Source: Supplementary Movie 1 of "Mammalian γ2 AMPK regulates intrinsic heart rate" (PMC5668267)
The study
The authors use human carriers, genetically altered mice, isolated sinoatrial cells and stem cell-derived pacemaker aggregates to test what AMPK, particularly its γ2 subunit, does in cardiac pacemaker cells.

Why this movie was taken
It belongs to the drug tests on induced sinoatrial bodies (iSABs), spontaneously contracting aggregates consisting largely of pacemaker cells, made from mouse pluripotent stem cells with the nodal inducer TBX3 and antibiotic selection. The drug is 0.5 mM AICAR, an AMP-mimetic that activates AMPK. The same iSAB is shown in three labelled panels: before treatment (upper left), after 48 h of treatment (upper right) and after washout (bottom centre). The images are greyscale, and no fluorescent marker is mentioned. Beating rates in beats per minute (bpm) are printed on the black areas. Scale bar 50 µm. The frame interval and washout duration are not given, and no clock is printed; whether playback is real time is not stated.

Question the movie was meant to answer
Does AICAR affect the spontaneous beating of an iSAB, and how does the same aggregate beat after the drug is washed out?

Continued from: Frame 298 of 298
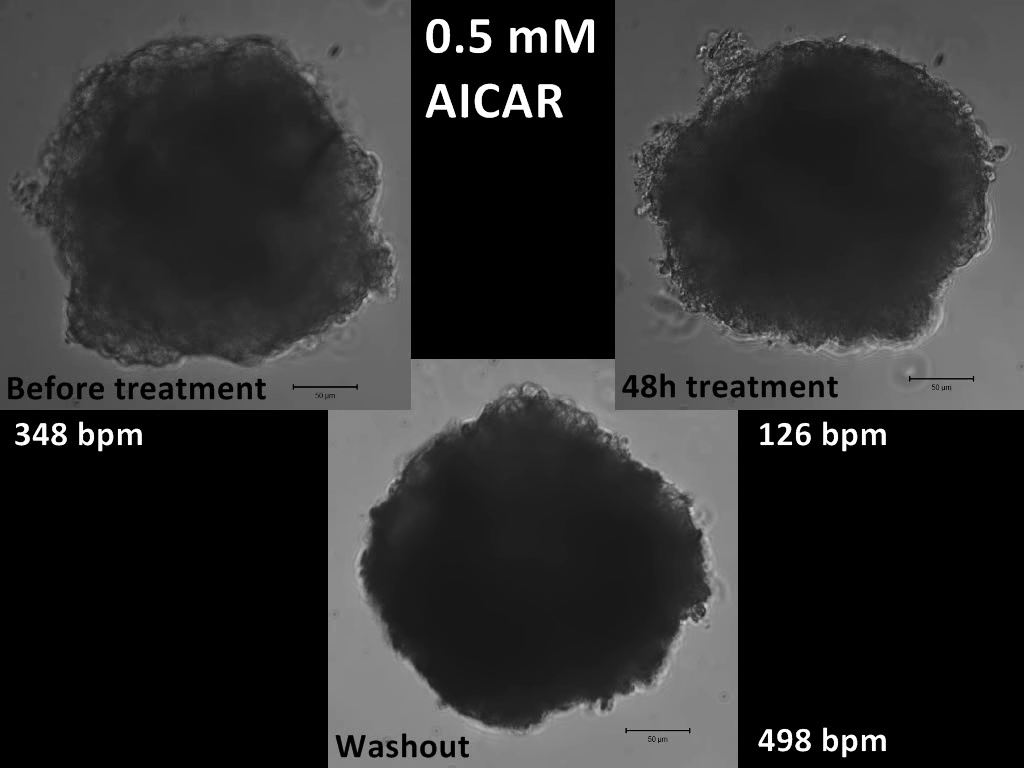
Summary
The iSAB generates its own rhythm. In sinoatrial cells, HCN current and calcium release feeding sodium–calcium exchange bring the membrane to threshold, and the resulting calcium rise shortens coupled cells. Low-energy signalling through AMPK could slow this clock to spare ATP.

The three recordings are side by side, so movie time is not treatment time. All three beat throughout, and each beat rocks or turns the ball, softening the rim and shifting it by up to about 3 µm with almost no change in outline area. Before treatment, the cycle lasts about 5.1 frames. After 48 h in AICAR, the iSAB gives 22 brief, regular contractions about 13.9 frames apart (for example frames 13–15, 55–57, 151–153, 249–251) and is nearly still between them. After washout, the rim softens and sharpens about every 3.5 frames. No recording shows progressive shortening or cell shedding.

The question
Yes, for this aggregate. The iSAB beats about 2.7 times more slowly in AICAR than before, and about 1.5 times faster than its starting rate after washout. Those ratios match the printed 348, 126 and 498 bpm within about 5% and put playback at roughly 29–30 frames per second, close to real time. The washout count is the least direct: with only 2.3 distinct exposures per beat, a faster rhythm of 2.7 frames would look the same, but only 3.5 fits the printed rate. Recovery argues against irreversible injury.

The cause is less certain. One aggregate without a vehicle or time control cannot exclude culture drift, and AICAR can raise adenosine as well as activate AMPK [PMC7226956]. In the paper's companion movie, compound 991, which activates AMPK at a different site [PMC5241553], also slows an iSAB (printed 474 to 90 bpm) and washes out to 414, and the contractions there follow those rates. That supports AMPK, but not γ2 specifically, and the overshoot does not recur there.

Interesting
First, AICAR slows the iSAB mainly by lengthening the quiet time between beats. The main twitch takes about a fifth to a third of a cycle (roughly 100–150 ms), and the rim moves about as far as before treatment, so there is no sign that contraction is much weaker. This fits slower diastolic depolarisation; lowered funny current, seen in isolated sinoatrial cells given AICAR [PMC12880560], is one candidate. Confidence is high for timing, low for force and mechanism. Voltage and calcium imaging with an AMPK-deficient iSAB and an adenosine-receptor blocker would separate the causes.

Second, the uneven rim excursions after washout do not mean an irregular rhythm. Placed at their phase in a single fixed cycle, they fall on one smooth wave, so coarse sampling of a fast, steady beat explains them. Its cycle, about 120 ms, leaves little or no quiet diastole, so relaxation must be fast or incomplete. Confidence is moderate; high-speed calcium imaging would decide.

Third, the untreated iSAB speeds up by about 5% during the recording, while the other two rates change by no more than about 2%. Warming or recovery from handling could do this. Confidence is moderate for the change and low for the cause; longer recordings at controlled temperature would test it. The aggregate stays about 230–240 µm across in all three conditions, so growth probably does not explain the rate changes.

